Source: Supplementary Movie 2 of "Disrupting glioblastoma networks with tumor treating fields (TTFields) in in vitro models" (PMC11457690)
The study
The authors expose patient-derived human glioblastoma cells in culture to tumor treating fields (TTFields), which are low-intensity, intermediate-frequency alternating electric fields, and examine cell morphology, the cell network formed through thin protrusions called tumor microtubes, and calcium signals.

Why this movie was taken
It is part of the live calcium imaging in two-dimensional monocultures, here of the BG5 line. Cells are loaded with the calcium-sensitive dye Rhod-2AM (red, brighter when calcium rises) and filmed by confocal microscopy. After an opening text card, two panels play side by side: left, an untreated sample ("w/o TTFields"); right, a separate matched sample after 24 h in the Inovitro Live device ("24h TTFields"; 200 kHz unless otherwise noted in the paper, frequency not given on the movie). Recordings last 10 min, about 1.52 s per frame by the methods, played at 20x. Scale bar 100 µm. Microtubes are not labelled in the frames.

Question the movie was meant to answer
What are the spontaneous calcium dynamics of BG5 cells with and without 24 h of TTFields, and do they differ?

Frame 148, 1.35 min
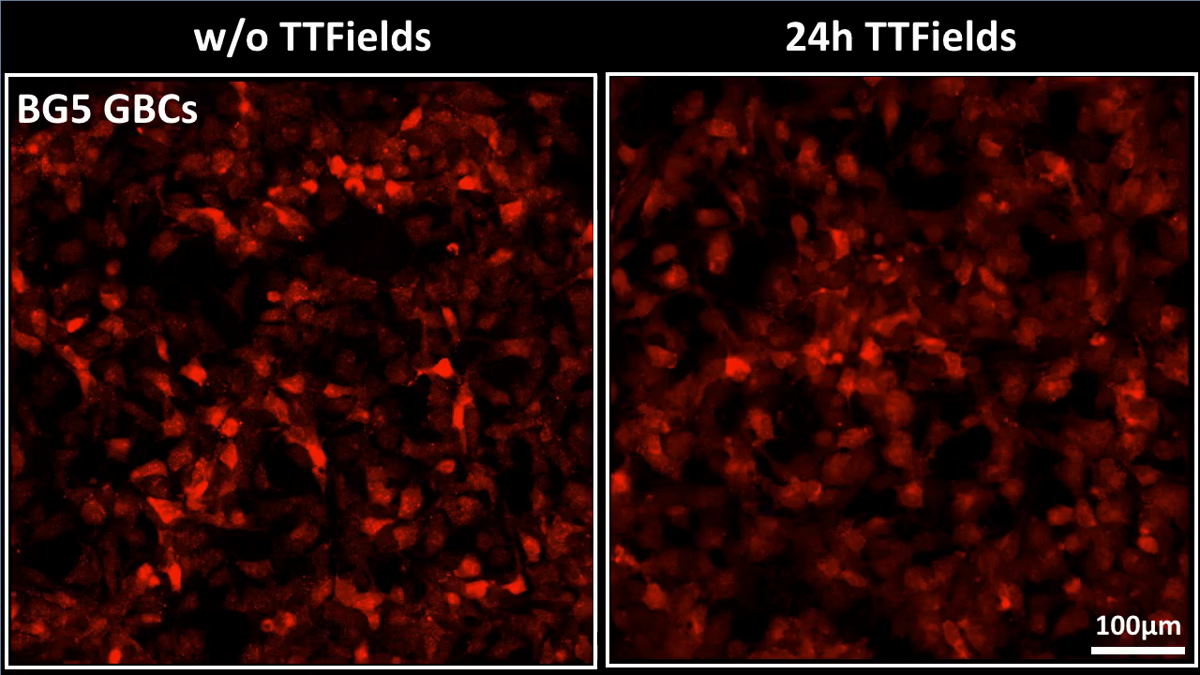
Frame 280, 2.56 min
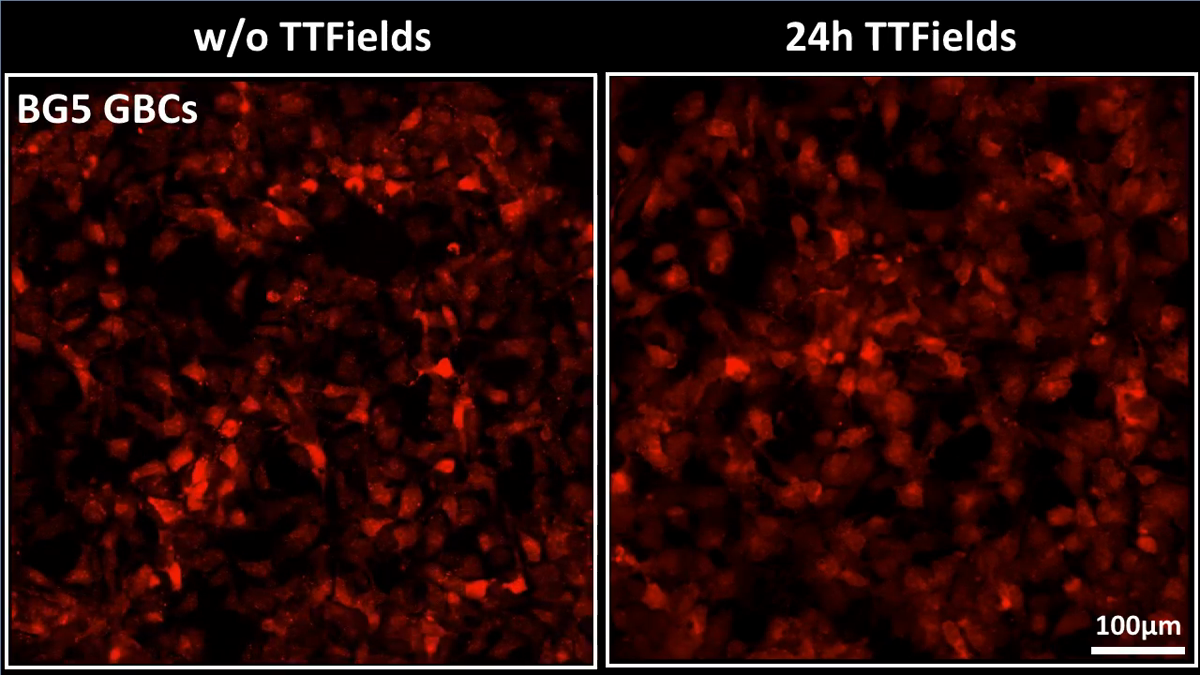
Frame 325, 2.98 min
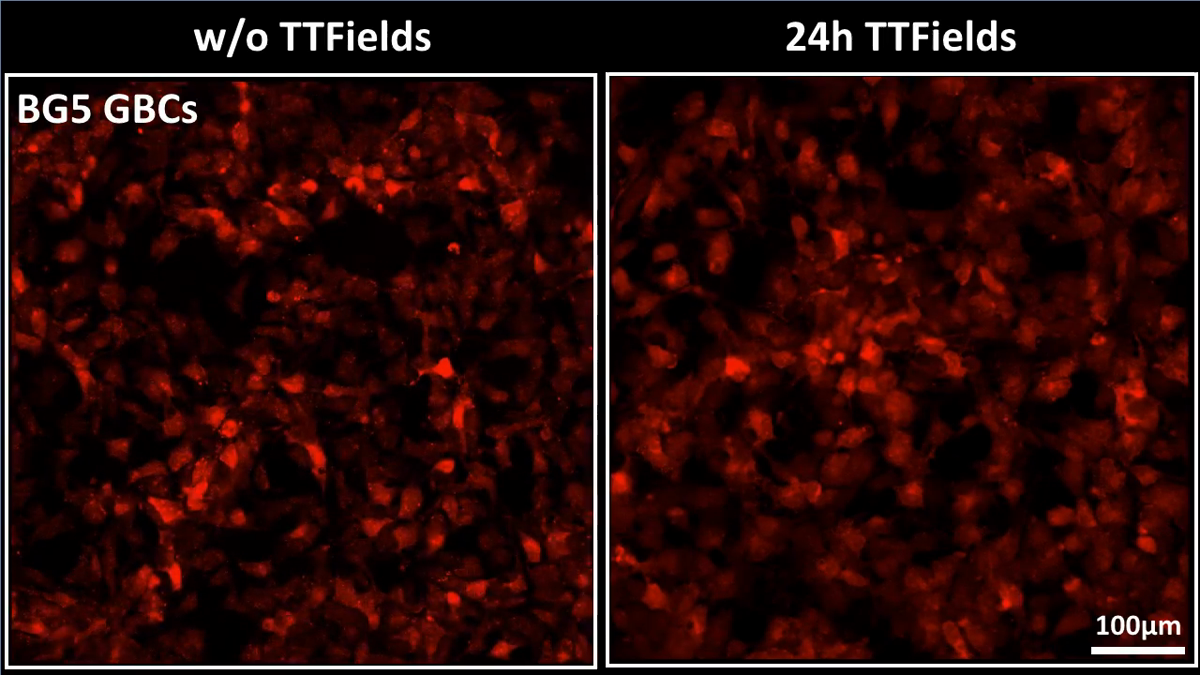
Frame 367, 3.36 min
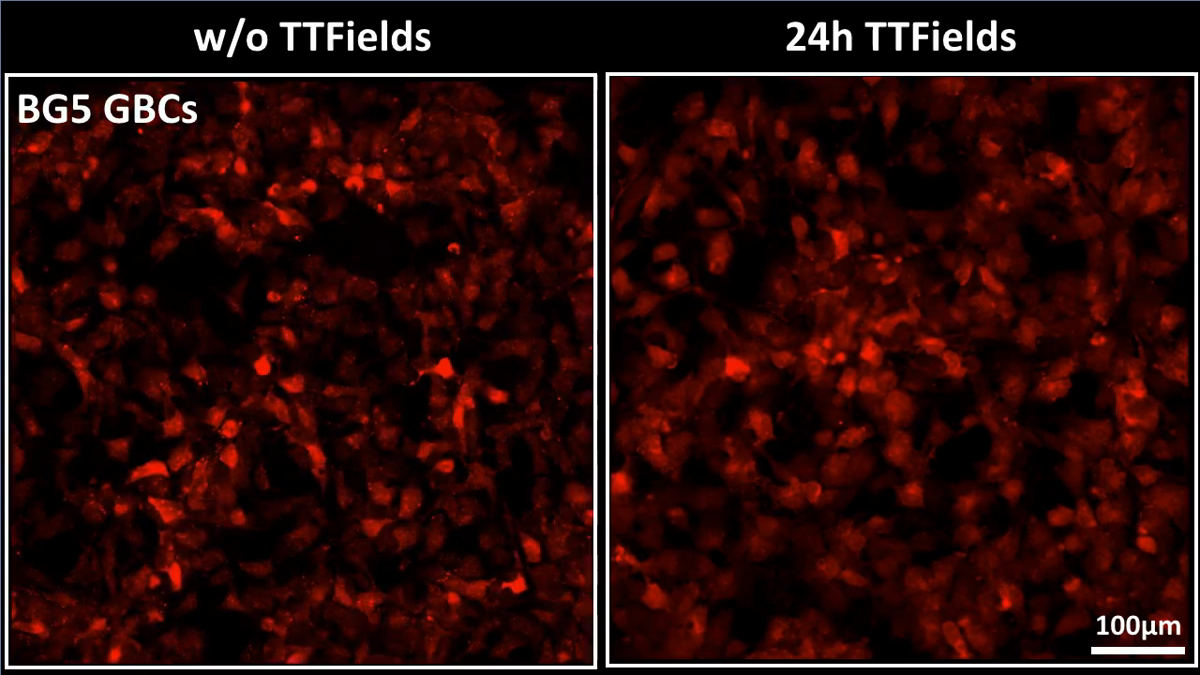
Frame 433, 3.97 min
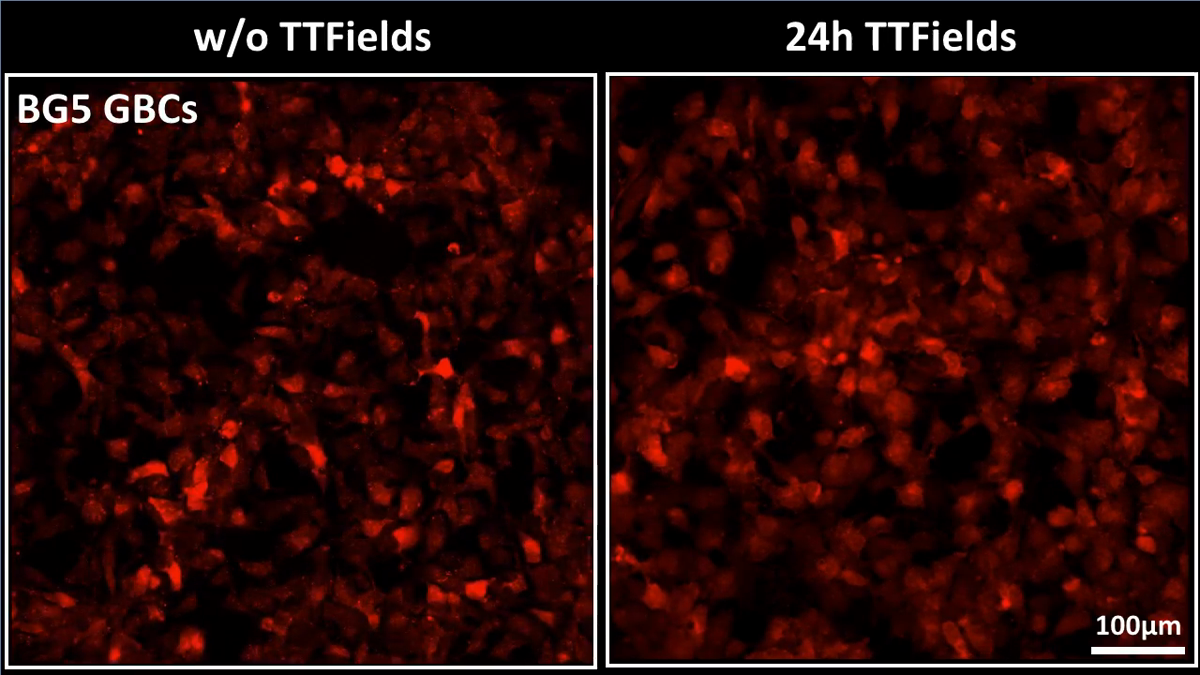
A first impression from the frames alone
The field-exposed culture wakes up during the recording. By the notes, about 2% of sampled treated cells fire before 2.56 min and about 30% after 7.52, while the untreated sheet fades. The kymograph agrees locally: one line is flat until about 7 min and then shows three rises. Bleaching would act in the opposite direction. Possible causes are relief of an ongoing suppression if fields are off, rewarming or handling recovery, or light-induced activation. Rapid recovery would mean a reversible brake on excitability, not loss of network structure (inference). Whether fields were off is not stated.

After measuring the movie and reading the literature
Calcium firing builds up during the recording
In one glioblastoma culture filmed after 24 hours of electric fields, cells firing calcium pulses rose from 19 to 46 of 144 sampled spots between the two halves of a ten-minute film, but one of three never-treated samples also built up, so the cause cannot be told.

The tests that would settle the cause - sham device, known field-off time, dark intervals - are not in this material. What follows is a confirmed observation with an undecided cause.

Glioblastoma cells in these cultures fire slow calcium pulses. An untreated BG5 sheet pulses vigorously; a sheet given 24 h of tumor treating fields is nearly silent at first. The first reader saw the silent sheet wake up and suggested a reversible brake.

The waking is real in this one field. Events rise 7, 10, 23, 31, 38 per two minutes, and firing regions go from 19 to 46 of 144 between halves; 28 are new, one drops out. It holds at four thresholds and without cell outlines or baseline fits. Drift, focus and saturation do not explain it, and artificial pulses are recovered equally early and late. The reader's clock includes the title card and compares unequal windows: 1.4% versus 29% becomes 1.4% versus 16%. The untreated sheet dims by about a fifth but does not fire less.

Across the paper's movies, 3 of 6 panels rise. Both 24 h-treated monolayers do (S24 only 1.28-fold). Neither untreated monolayer does, though untreated BG5 is near ceiling. The untreated tumoroid rises 12 to 53; the acute-field tumoroid does not. So fields are not required for a rise, but the tumoroid is another preparation, with uncorrected local deformation, and cannot exclude release from fields in BG5. The paper does not say whether fields were on during these recordings. Recruitment in BG5 is scattered, as light, dye or temperature could produce; that is inference. Confocal light inducing calcium transients is known to me only from a cited title. I give session-related change about 40%, chance network fluctuation 30%, field release 25%, artefact under 5%.

Supplementary Fig. 4b shows the same field, and the treated traces in 4a are silent for about four minutes before firing starts; the text read does not remark on it.

One practical point stands apart from cause. The paper calls a cell active only after four peaks in ten minutes, so late recruits are scored inactive: 47 of 144 treated regions fire at least once, 8 reach four peaks. Suppression itself stands (untreated 89.7% and 79.5%), but in this recording its size depends on when one looks. Whether the other recordings behave this way is untested.

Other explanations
1. Release from a field brake, about 25%. For: 2 of 2 24 h-treated monolayers rise, 0 of 2 untreated monolayers do; the acute-field tumoroid stays quiet. Against: the untreated tumoroid rises; the S24 rise is small (1.28-fold). Field state during imaging is not stated; the paper says Inovitro Live allows imaging during continuous application. If fields stayed on, this fails.

2. Slow random fluctuation in a sparse network, about 30%. For: one 10 min field per condition, 3 of 6 panels rise. Against: 25 of 28 changing blocks rise, block-shift p=0.0002; but that test treats blocks as independent and cannot exclude a shared slow fluctuation.

3. Focus, motion, encoder or detector artefact, under 5%. For: slight baseline brightening, compressed file. Against: checks.

4. Spread from early pacemakers: low as main cause. BG5 p=0.50; S24 p=0.07, suggestive and not excluded; tumoroid test has no power.

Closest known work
Nearest opened: PMC11457690 (source). Same recording; suppression averaged over 10 min, late onset visible in Supp Fig 4a,c but undiscussed. Left as new: only the count of recruitment over time.

PMC11567556 (opened by keyword; organoid phototoxicity): its reference list cites Knight et al., 'Live cell imaging using confocal microscopy induces intracellular calcium transients...' and Lavi et al. 2003, visible light raising intracellular calcium in cardiac cells. Known kind of effect, by title only; primary papers not opened; other cells, no TTFields.

PMC7642238 (opened by keyword): light and medium phototoxicity in neuronal imaging; no minute-scale recruitment in passages read.

PMC8962950 (opened by keyword): glioma cilia frequencies recover 4-5 days after TTFields stop; reversible, but not calcium and far slower.

PMC8126200 (opened by keyword): review of reversible field effects on membranes and CaV1.2; no post-field calcium recovery in passages read.

PMC11650428 (abstract only): calcium oscillations in cortical spheroids during low-frequency field exposure.

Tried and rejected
- Sudden onset at about 7 min: gradual from the first minutes.
- Untreated sheet loses activity: only brightness falls; the low last minute in a check includes the frozen tail, trimmed in a check.
- Spread from early foci: not seen in BG5; S24 suggestive, p=0.07.
- Tumoroid rise from whole-sample drift: counts unchanged after rigid registration; local deformation not tested.
- Early events missed by the detector: rejected by injection.
- First-pass tumoroid numbers in a check included title-card frames and were discarded.
- My earlier wording that the untreated tumoroid refutes field release was too strong and is withdrawn.

